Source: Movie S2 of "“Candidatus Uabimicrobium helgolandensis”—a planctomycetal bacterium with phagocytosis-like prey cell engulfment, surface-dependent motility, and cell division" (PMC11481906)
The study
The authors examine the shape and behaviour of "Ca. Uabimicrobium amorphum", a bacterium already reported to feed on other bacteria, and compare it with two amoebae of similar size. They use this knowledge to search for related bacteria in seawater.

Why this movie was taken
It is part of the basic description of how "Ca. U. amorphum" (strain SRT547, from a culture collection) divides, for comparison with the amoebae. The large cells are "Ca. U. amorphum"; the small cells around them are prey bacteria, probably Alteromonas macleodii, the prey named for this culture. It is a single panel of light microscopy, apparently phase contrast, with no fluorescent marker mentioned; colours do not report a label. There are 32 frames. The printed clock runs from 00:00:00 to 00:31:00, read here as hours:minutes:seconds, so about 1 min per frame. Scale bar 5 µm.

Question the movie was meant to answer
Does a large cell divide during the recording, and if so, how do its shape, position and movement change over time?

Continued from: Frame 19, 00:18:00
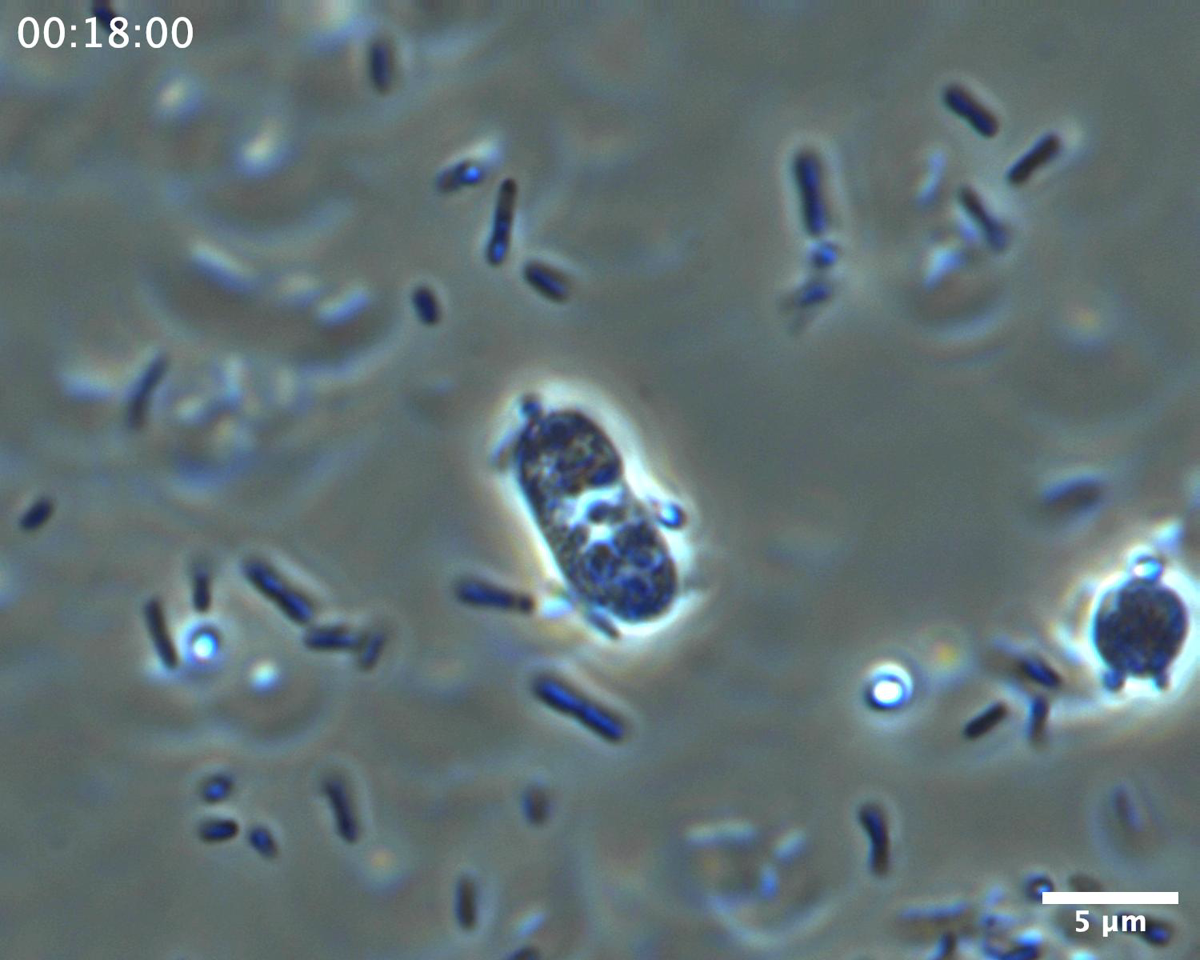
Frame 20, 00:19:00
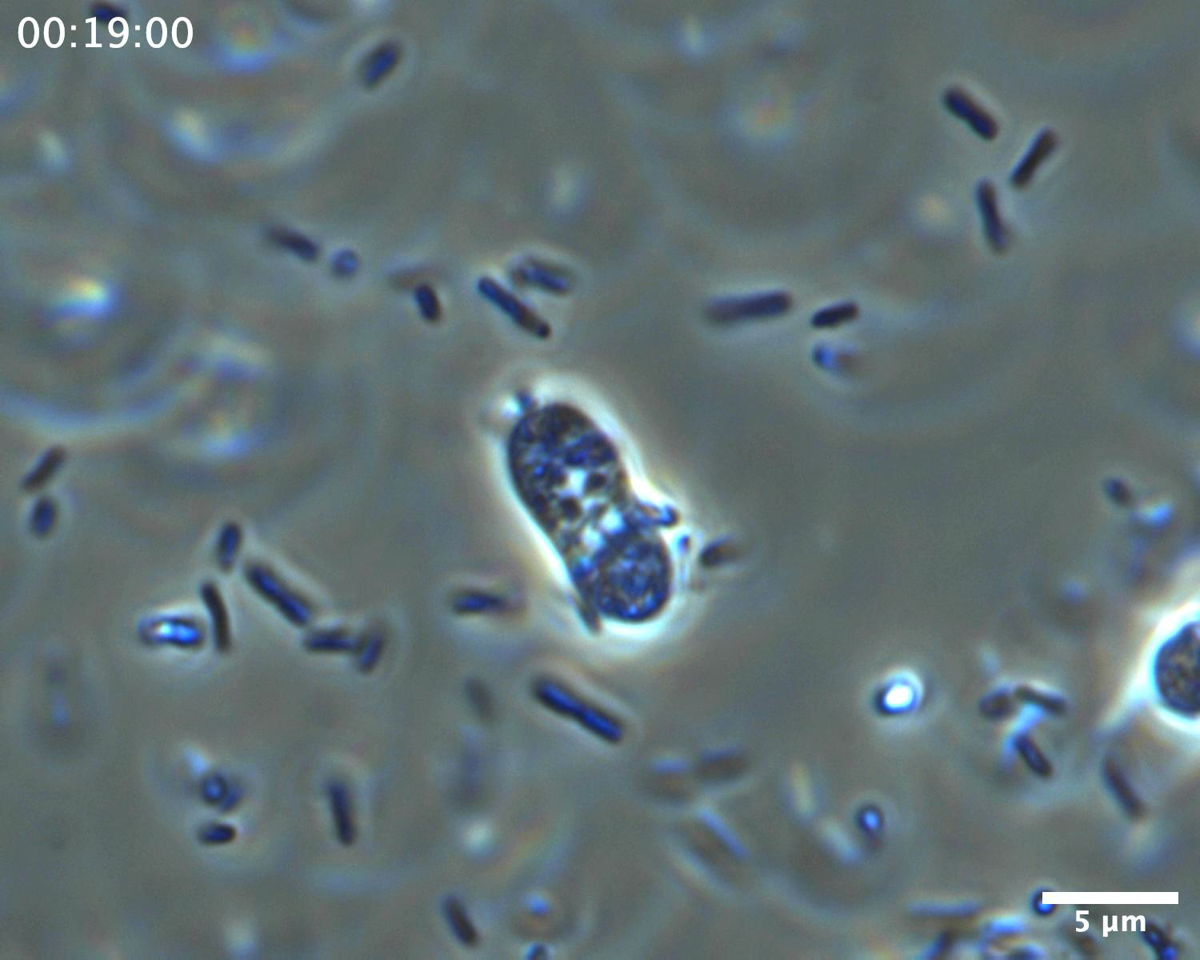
The larger predator's waist is narrowing slowly, which makes division the better explanation. The indentation on the prey-bearing flank is sharper, and the opposite flank, nearly straight a minute ago, now bends slightly, perhaps the first hint of a two-sided furrow. The waist measures about 3.6 µm, between lobes about 4 and 3.7 µm wide and of similar length, while the cell is about 8.7 µm long and barely moves. The prospective split therefore looks close to equal.

The prey body beside the dent has changed from a bright, end-on dot into a short rod. Its outer tip projects about 1 µm from the shoulder of one lobe, and its inner part merges with that lobe. The predator may be starting to engulf it; a rod tilting over the surface could look the same.

The pale band has not held as a partition: its spaces have broken up and extended from the waist into the other lobe, while the lobe with the rod is densely granular. Vacuoles probably still remodel during constriction and may be shared unevenly.

The smaller predator glides about 2.5 µm farther and is partly out of the field, so whether it keeps its prey cannot be judged.

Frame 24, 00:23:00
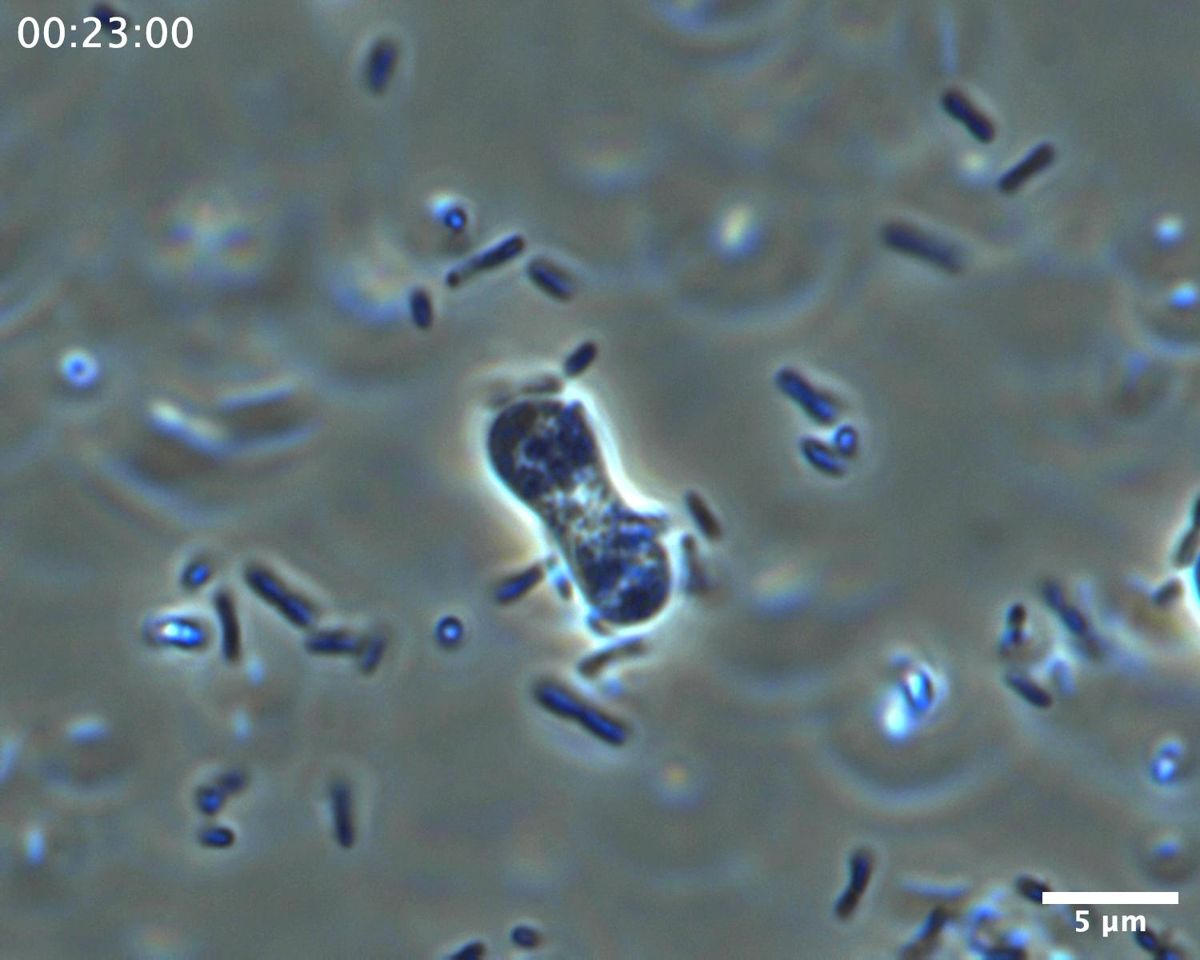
The larger predator is now constricting from both sides, which makes division much more likely than a bend. The flank that was almost straight curves clearly inward, opposite the older indentation. The cell has stretched to about 9.3 µm, with a waist near 3 µm that looks longer and more neck-like. Progress is slow: the waist narrows by only about 0.6 µm in four minutes, while one lobe shifts outward a little and the other hardly moves. The lobes are each a little under 4 µm wide, so this looks more like fission than budding.

One prospective daughter is probably feeding as it divides. The rod at the shoulder of its lobe sinks in from 00:20:00: an elongated body with a bright core lies within the lobe's outline, joined to a tip that still projects, and by 00:23:00 only a faint stub remains outside. Engulfment fits this sequence best, although a rod tilted over the lobe could mimic it.

Dense contents fill both lobes, leaving a pale, finely granular waist. Pale space still spread briefly into one lobe at 00:22:00, so vacuoles probably keep remodelling while most material is drawn apart. What drives the narrowing is not visible; lobes pulling apart could contribute. Other rods gather at both ends and beside the waist. The smaller predator stays mostly out of view.

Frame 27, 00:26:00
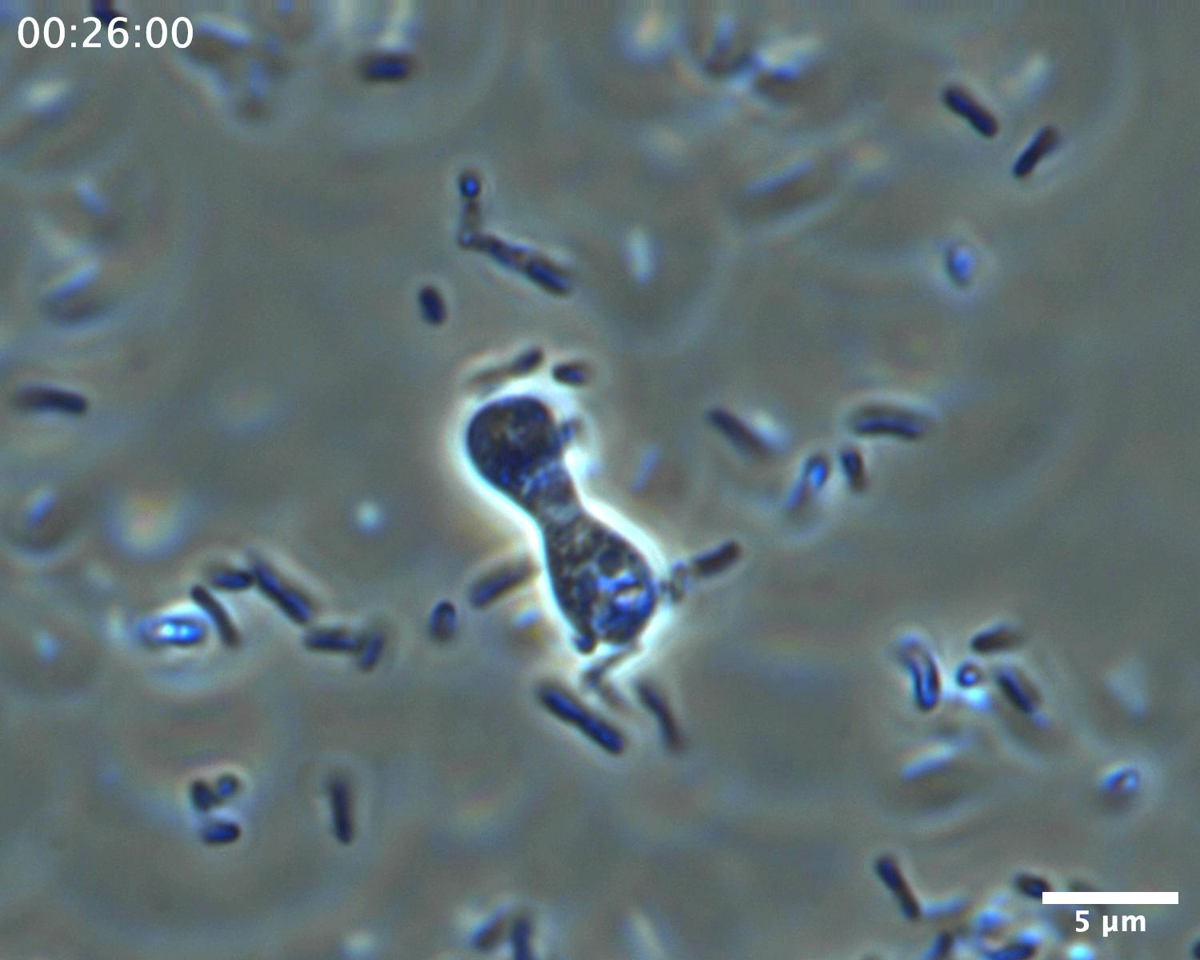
The dividing predator is being drawn into a true neck, and the narrowing is speeding up. The waist shrinks from about 3 µm to 2.4 µm by 00:25:00, then to about 1.8 µm in the next minute, while the cell lengthens only from about 9.3 to 10 µm. Lobes crawling in opposite directions could stretch this soft bridge, as some amoebae do when they divide, but an unseen constricting machinery could also be at work.

The daughters-to-be look different. One is round, dense and about 3.5 µm wide; the other is pear-shaped, tapers into the neck and holds most of the pale, vacuole-like spaces around dense bodies. The rod stub at this lobe's shoulder is gone by 00:24:00: the outline there is smooth, and an elongated body with a pale crescent beside it lies inside. The cell has therefore probably completed a meal during division and enclosed it in a vacuole, which would give this daughter the larger share of prey; a rod lying over or under the lobe is not fully excluded. Dense material still occupies part of the neck, so the two sides may still be connected.

One rod stays at the pear-shaped lobe's pole and another points outward from its flank beyond small bodies, so prey adhesion continues. The smaller predator has left view.

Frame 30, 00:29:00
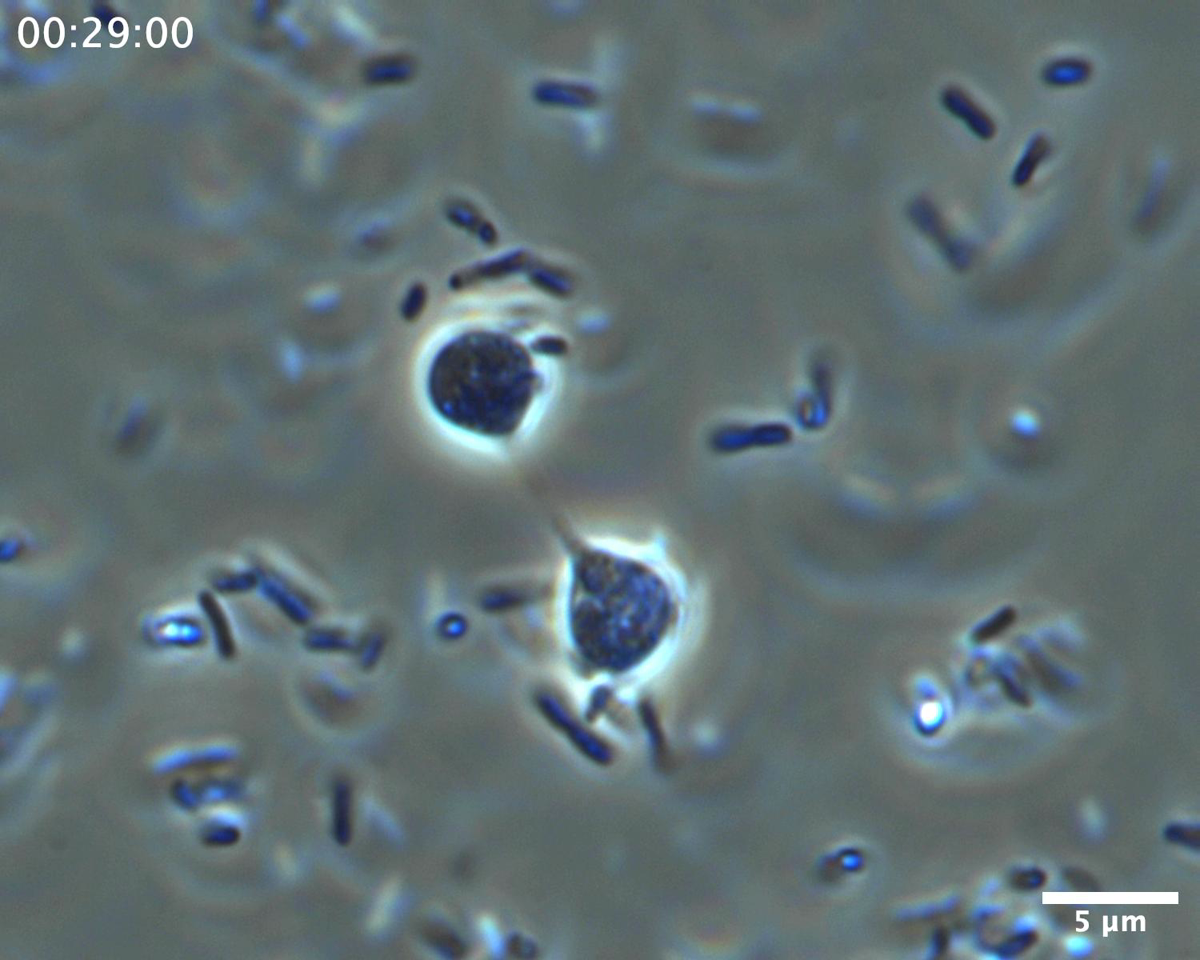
The predator has almost completed division into two daughters of similar size, each about 4 µm wide, linked by a fine thread. Separation accelerates: the neck narrows to about 1.3 µm by 00:27:00, then collapses to roughly 0.5 µm by 00:28:00. In the next minute it is drawn out to 4–5 µm and thins further. It fades toward the rounder daughter, so I cannot tell whether it is still continuous there.

The daughters move apart in opposite directions, the rounder one slightly farther, while nearby settled prey stay put. No current would do that, so they probably crawl apart and stretch the bridge by traction. An early constricting machinery remains possible, but a ring alone would not lengthen the thread this way. Pale space clears from the neck first: at 00:27:00 it is filled with granular material about as dense as the lobes. That cytoplasm probably drains into the daughters as the neck becomes a thread, leaving mostly envelope.

Both daughters round up, each tapering toward the thread, and the large pale spaces in the pear-shaped one give way to finer granules. Near-equal fission now fits better than budding.

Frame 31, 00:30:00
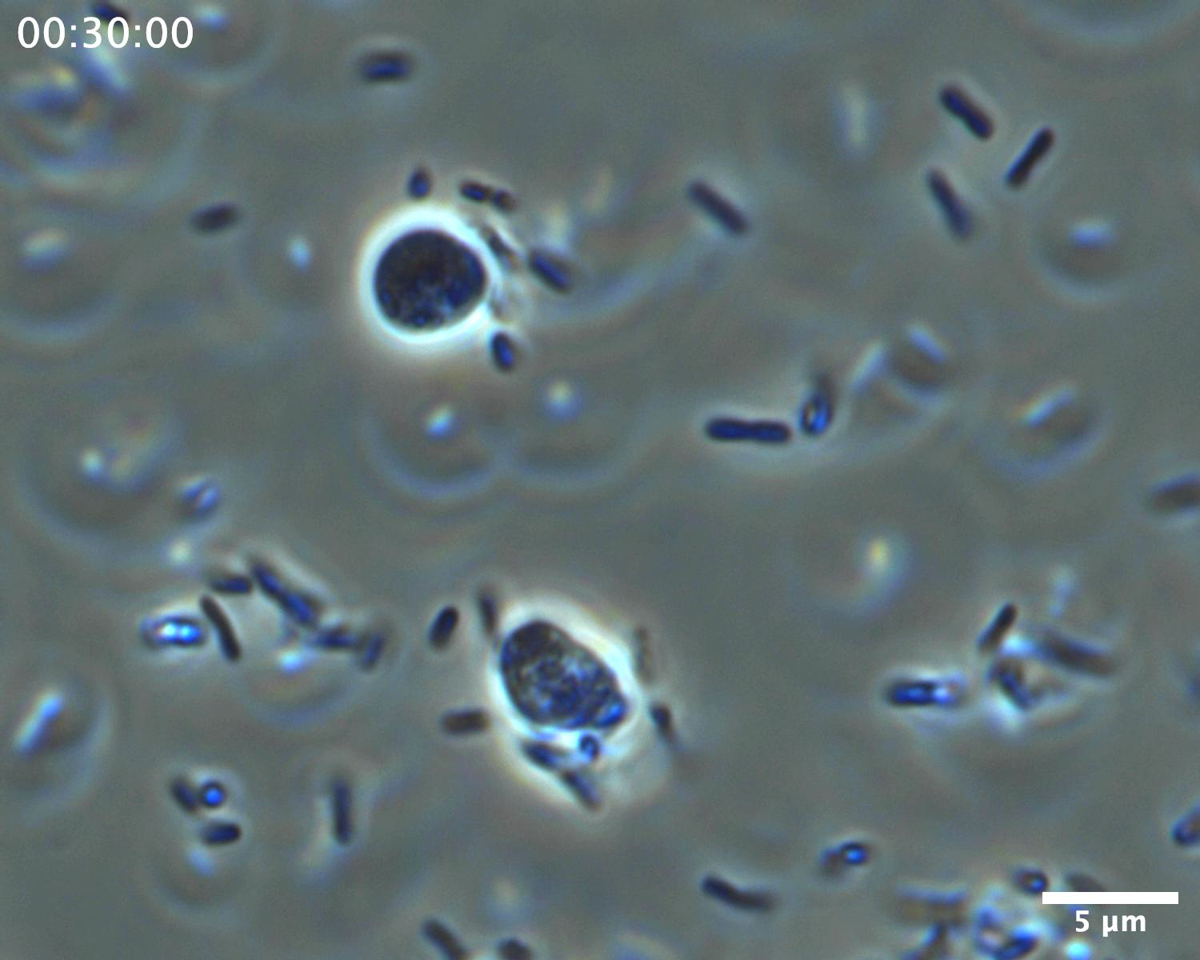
The predator has completed division: the two daughters are now separate cells, with no visible thread between them. Their centres move from about 10 to 15 µm apart in one minute, the rounder daughter travelling roughly 4 µm and its sister 3 µm, while settled rods between and beside them stay put. This supports crawling apart by traction, which probably stretched the thread until it broke. The tapered points where it attached have smoothed away, as expected if tension was released and the remnants were drawn back into the soft envelopes, although a very fine strand out of focus would be missed. The break itself falls between frames.

The daughters still differ inside. The rounder one, about 4 µm wide, is uniformly dense; the other is oval, about 5 by 3.6 µm, and again shows pale, vacuole-like spaces. Rods crowd one end of this oval daughter, and a bright body lies at that margin, perhaps prey in a pocket, so feeding may resume at once, but uptake is not shown.

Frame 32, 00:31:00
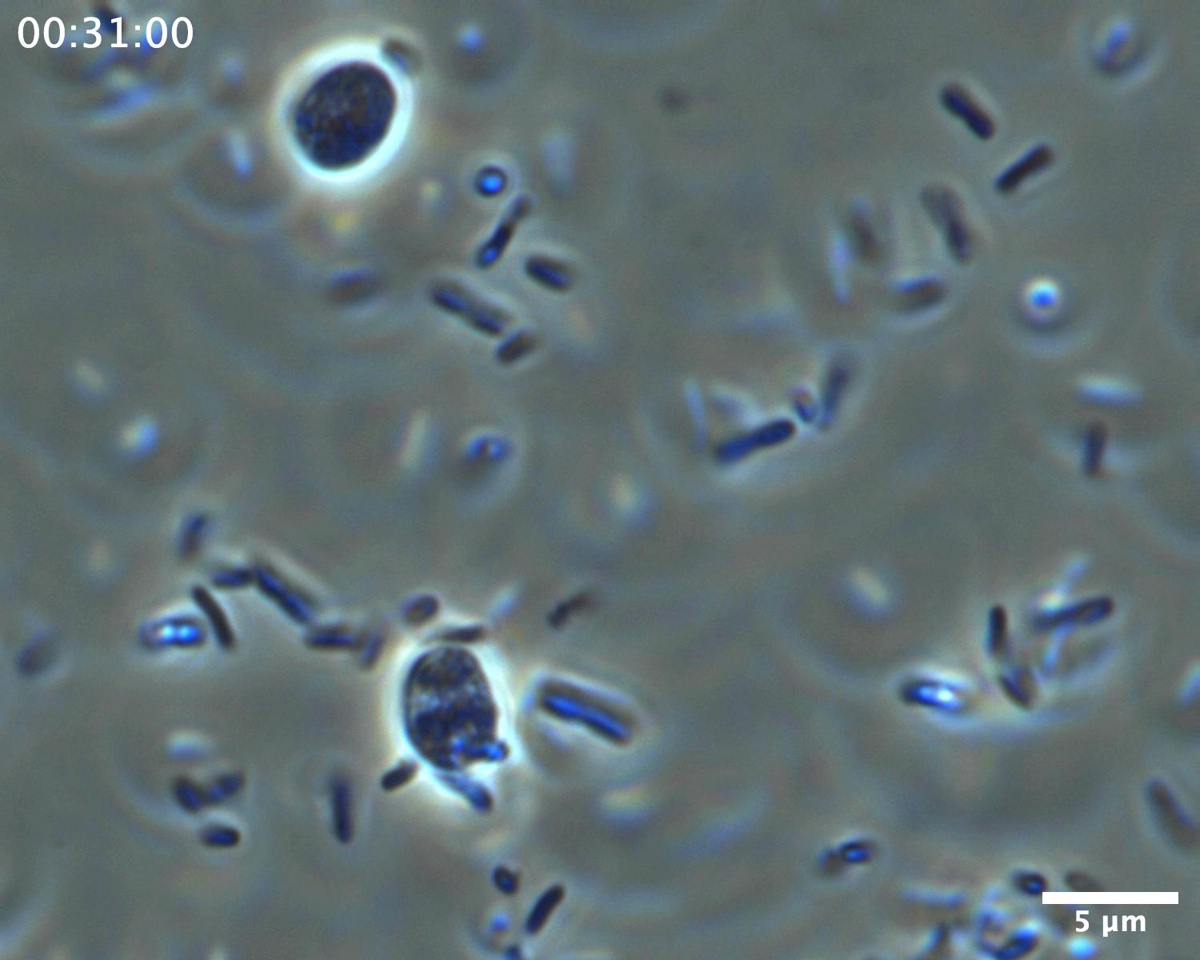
The two daughters now crawl independently, which confirms that division is complete. The rounder one travels nearly 7 µm farther along its outward course, faster than in the previous minute. Its sister moves about 4 µm but turns sideways toward a prey group, so its path no longer opposes its sibling's. Their centres are now about 22 µm apart, with no visible thread, while many settled rods stay put, again favouring gliding over a current.

The rounder daughter leaves behind most rods that had gathered beside it, keeping at most one body at its margin. The oval daughter still has several rods close by, and the bright body at its prey-crowded end has travelled with it. That body now seems to straddle the envelope, partly over the cell and partly projecting, so it may be prey being engulfed; a rod lying on the surface would look similar.

A pale band crosses this daughter between dense masses, probably vacuoles still remodelling; without a furrow, it does not show a new division.

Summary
"Ca. U. amorphum" is a soft, flexible bacterium that glides, remodels its interior and divides among its prey. From 00:00 to 00:03 (minutes:seconds in this summary stand for the clock's hours:minutes, so 00:03 is 3 min) the large cell shifts 2–5 µm per minute and reverses, then turns again. It then nearly stops, staying about 6 µm across while pale, probably vacuole-like spaces merge and split around dense contents. It lengthens from 00:12–00:13, reaching about 7.5 µm by 00:15, while its outlined area stays near 30 µm², so it is reshaped rather than growing. An indentation becomes clear on one flank at 00:16 and gains an opposing curve by 00:19–00:23. The waist narrows slowly, from about 4 µm at 00:16 to 2.4 µm at 00:25, then rapidly, to a thread about 0.5 µm wide at 00:28. The lobes move apart, probably crawling, until no thread is visible at 00:30. By 00:31 two daughters of similar size, about 4 µm wide, are 22 µm apart on independent paths. Smaller predators pass through, mostly at 3–6 µm per minute. Rods often adhere to all these cells and may be released; one is probably engulfed by a dividing lobe between 00:19 and 00:24.

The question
Yes: one large cell divides into two similar-sized daughters, and the movie shows this clearly. The cell is compact and round at 00:00 and 00:07, elongated at 00:15, waisted at 00:19, thread-linked at 00:28–00:29 and separate at 00:30–00:31. This agrees with the binary fission described for the species (PMC6906331). Early travel gives way to little movement during elongation and constriction; the daughters then move apart at about 3–7 µm per minute. Settled rods stay in place, so a general current does not explain this. The movie answers only partly how division works: traction probably stretches the bridge, but no force, division protein or DNA is visible. The exact moment of breakage falls between frames.

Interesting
Movement seems linked to the division cycle. The parent almost stops about 8 minutes before elongating, whereas its daughters and the smaller predators travel several µm per minute, still below the 8–16 µm per minute reported for this species (PMC6906331), although one frame a minute misses detours. Division might suppress gliding, or a full, large cell may simply move less. Confidence is low to moderate, from one division; tracking many cells by size, feeding state and time to division would test it.

The furrow starts on one side and narrows by about 0.2 µm per minute, then three to four times faster as the neck becomes a thread. This suggests traction completes what a slower process begins. Confidence is moderate for traction and low for an early machinery. Comparing adhesive with non-adhesive surfaces, with a membrane dye and faster imaging, would help.

The cell probably feeds while it divides. A rod at the shoulder of one lobe shortens outside as an elongated body appears inside, and the outline is then smooth. That lobe becomes the daughter with pale spaces, while its sibling is uniformly dense, so siblings may start with different meals. Confidence is moderate for the uptake and low for unequal inheritance, because focus and overlying rods could contribute. Fluorescent prey, a DNA stain and three-dimensional imaging through division would test it.

